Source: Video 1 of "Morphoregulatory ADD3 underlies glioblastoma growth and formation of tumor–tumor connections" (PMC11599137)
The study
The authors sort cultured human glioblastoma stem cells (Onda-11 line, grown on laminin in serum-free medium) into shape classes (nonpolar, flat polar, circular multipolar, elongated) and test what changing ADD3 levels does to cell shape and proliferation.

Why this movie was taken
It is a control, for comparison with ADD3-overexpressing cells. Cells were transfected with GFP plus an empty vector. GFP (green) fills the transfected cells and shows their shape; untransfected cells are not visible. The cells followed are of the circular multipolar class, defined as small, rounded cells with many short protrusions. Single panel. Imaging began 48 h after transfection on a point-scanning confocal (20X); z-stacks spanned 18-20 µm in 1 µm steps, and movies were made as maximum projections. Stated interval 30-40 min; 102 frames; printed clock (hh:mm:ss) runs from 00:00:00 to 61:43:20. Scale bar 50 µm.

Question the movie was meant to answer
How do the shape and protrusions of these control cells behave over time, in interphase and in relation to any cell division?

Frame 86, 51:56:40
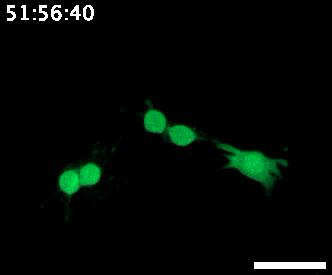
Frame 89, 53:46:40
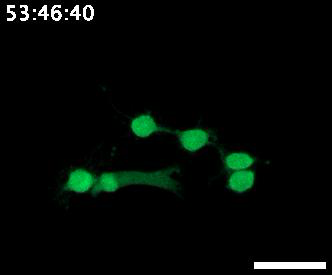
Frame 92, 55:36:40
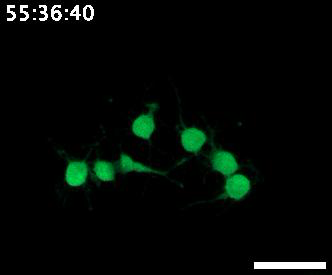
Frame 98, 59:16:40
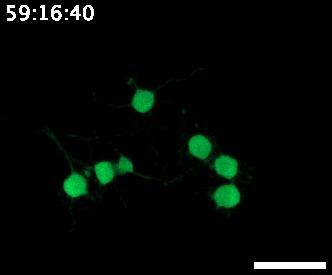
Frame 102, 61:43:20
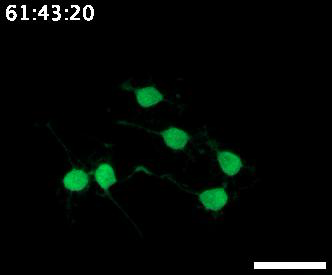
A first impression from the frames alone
Most of the cytoplasm appears to pour into a broad sheet that collapses into a long-lived, probably anucleate, satellite swelling. Seen: after about 33 h as a compact round cell, this cell put out a wide forked sheet of about 43 µm. Its body shrank to a small bright sphere at the rear (frames 89-90). The sheet then collapsed into a bright wedge 15-19 µm from the body, joined to it only by dim GFP. The wedge lasted about 4-5 h, shrank as the body filled out (frames 98-99), and ended as a swelling within a continuous thin process (frame 102). No smooth rounding or furrow came first, so this is not one of the four divisions. Established: some migrating neural cells move a cytoplasmic dilation ahead of the nucleus before nuclear translocation. Inference: this may be a failed translocation, where the front advanced, the nucleus stayed behind, and contraction trapped cytoplasm in a front compartment that later drained or moved outward. Near-complete pinching into a cytoplast is the unusual alternative. The movie's question covers ordinary protrusions and division, and this fits neither.

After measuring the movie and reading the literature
Brain tumour cell briefly splits off its cytoplasm
In one of ten tumour cells followed in a control movie, a round cell threw out a wide flat sheet, was drawn forward and sprang back, and left a large lump of cytoplasm beside it that shrank away over about five hours as the cell body filled out again.

The key tests for mechanism cannot be run: there is no nuclear, membrane or motor marker, no photobleaching and only one frame per 37 minutes. What follows is one event in one of the ten GFP cells of this control movie.

About 33 hours after its birth, a compact round cell sends out a broad sheet reaching 49 um from its centre within a single interval (frames 87-88). A scan of all 102 frames found sheets of this size nowhere else: 450-823 px against at most 342 px. The round body shrinks from 14.5 to 10.7 um while its touching sister stays near 15 um. The body moves about 18 um forward and then 9 um back, and the sister is dragged and recoils too. The sheet retracts into a bright wedge 15-19 um from the body that lasts about five hours.

The wedge's share of projected GFP falls from 0.45 to 0.32 and then to 0.09 by frame 100, when the body is again 14.5 um across. So the first reader's observation holds, and its 'drained or moved outward' is narrowed to mostly drained, with a 7% remnant in a thin process. That the GFP went back into the body is an inference: early on the wedge loses 13.5k while the body gains 6.5k, and the sum changes over time. A maximum projection cannot settle this; rounding alone halves the total in Video 3. GFP persists along the neck, but touching separate cells can look as bright, so an open bridge is likely, not proven.

No other movie (0 of 4) shows the full sequence. One Video 3 control cell has a related lobe beyond a mild neck, which fades and vanishes at mitotic rounding; its loss is not matched by the body. Video 4 is doubtful.

I favour reversible spreading and retraction in one continuous cell (about 70%). Failed nuclear translocation is one version of it, supported by the recoil but untested. An invisible neighbour making the neck, or remodelling before mitosis, remain open.

The paper does not report the event. Fig 4A shows this field just before it and after it and calls the class unchanged; Fig 4C plots all such cells as unchanged. As an endpoint statement that stands, since the cell returns to its class.

Interneurons make similar swellings that last about 11 minutes. What is left as new is a glioblastoma cell, a broad sheet first, and a swelling that lasts some 25 times longer and then empties.

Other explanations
1. Complete severing into a cytoplast, then refusion or loss: about 8%. Against: GFP 39-75 along the gap in frames 92-98 and a connected process at 100-102; body diameter recovers. Blur and touching-cell readings mean it is not excluded.
2. Another GFP cell arriving or dividing: about 3%. Against: none nearby beforehand, no rounding or furrow, sheet continuous with the body from frame 88.
3. Neck imposed by an invisible unlabelled neighbour: about 15%. For: untransfected cells are not seen and the Video 1 background is clipped to zero, so this cannot be tested there. Video 3 with stretched contrast shows no cell in the gap, weak evidence.
4. Late-interphase remodelling before mitosis: about 20%, overlapping the best explanation. For: another Video 1 cell spreads in frame 86 and rounds in 87; the Video 3 lobe precedes rounding. Against: this cell does not divide by frame 102; it was about 33 h old, whereas the two cells of the first division divided at about 42-44 h.
5. Artefact of focus, splice, saturation or drift: under 2%.

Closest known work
Nearest opened: PMC7642122. Migrating cortical interneurons form a cytoplasmic dilation ('swelling') in the leading process before nucleokinesis; control swellings last 11.27 +/- 0.99 min, and 18.31 min with JNK inhibited. Same: cytoplasm-filled swelling in front of a soma. Different: neurons, thin leading process, repeating cycle, imaged every 2-10 min. Left as new: a glioblastoma cell, a broad sheet first, recoil of the body, a swelling lasting about 5 h (some 25 times longer) that empties again.
PMC11790904 (opened at passages): leading-process extension raises membrane tension and triggers actomyosin activation at the cell rear and somal translocation in olfactory interneurons. Same logic of extension then soma movement; the passages read do not describe a cytoplasmic satellite.
PMC12916726 (searched inside): glioblastoma microtubes branch, protrude and retract; the passage returned has no such compartment.
Openings only, not tests: PMC7490296 (30), PMC3062553 (25), PMC6627020 (34, nuclear deformation and recoil in confined HT1080 cells), PMC6503361 (33, 34) and PMC7044427 (34), PMC4552846 (24, fragments cut by needle), PMC13419584 (31, neutrophil cytoplasts).

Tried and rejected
GFP conservation as a test: invalid in a maximum projection. Neck brightness as proof of an open bridge: rejected, since touching cells also read high. 'Moved outward' as the main fate: only about 7% stays in the process. Video 3 as a full repeat: rejected, because the neck is mild and the lobe's loss is not matched by the body. Process-tip swellings as the same thing: a founder carries a tip bulb in frames 1-13 (about 125 px) that is withdrawn at rounding, so small tip swellings are ordinary; the wedge is larger and next to the body. Video 5 leaves a detached process tip from a thin process. Nine searches gave no matching glioma report.

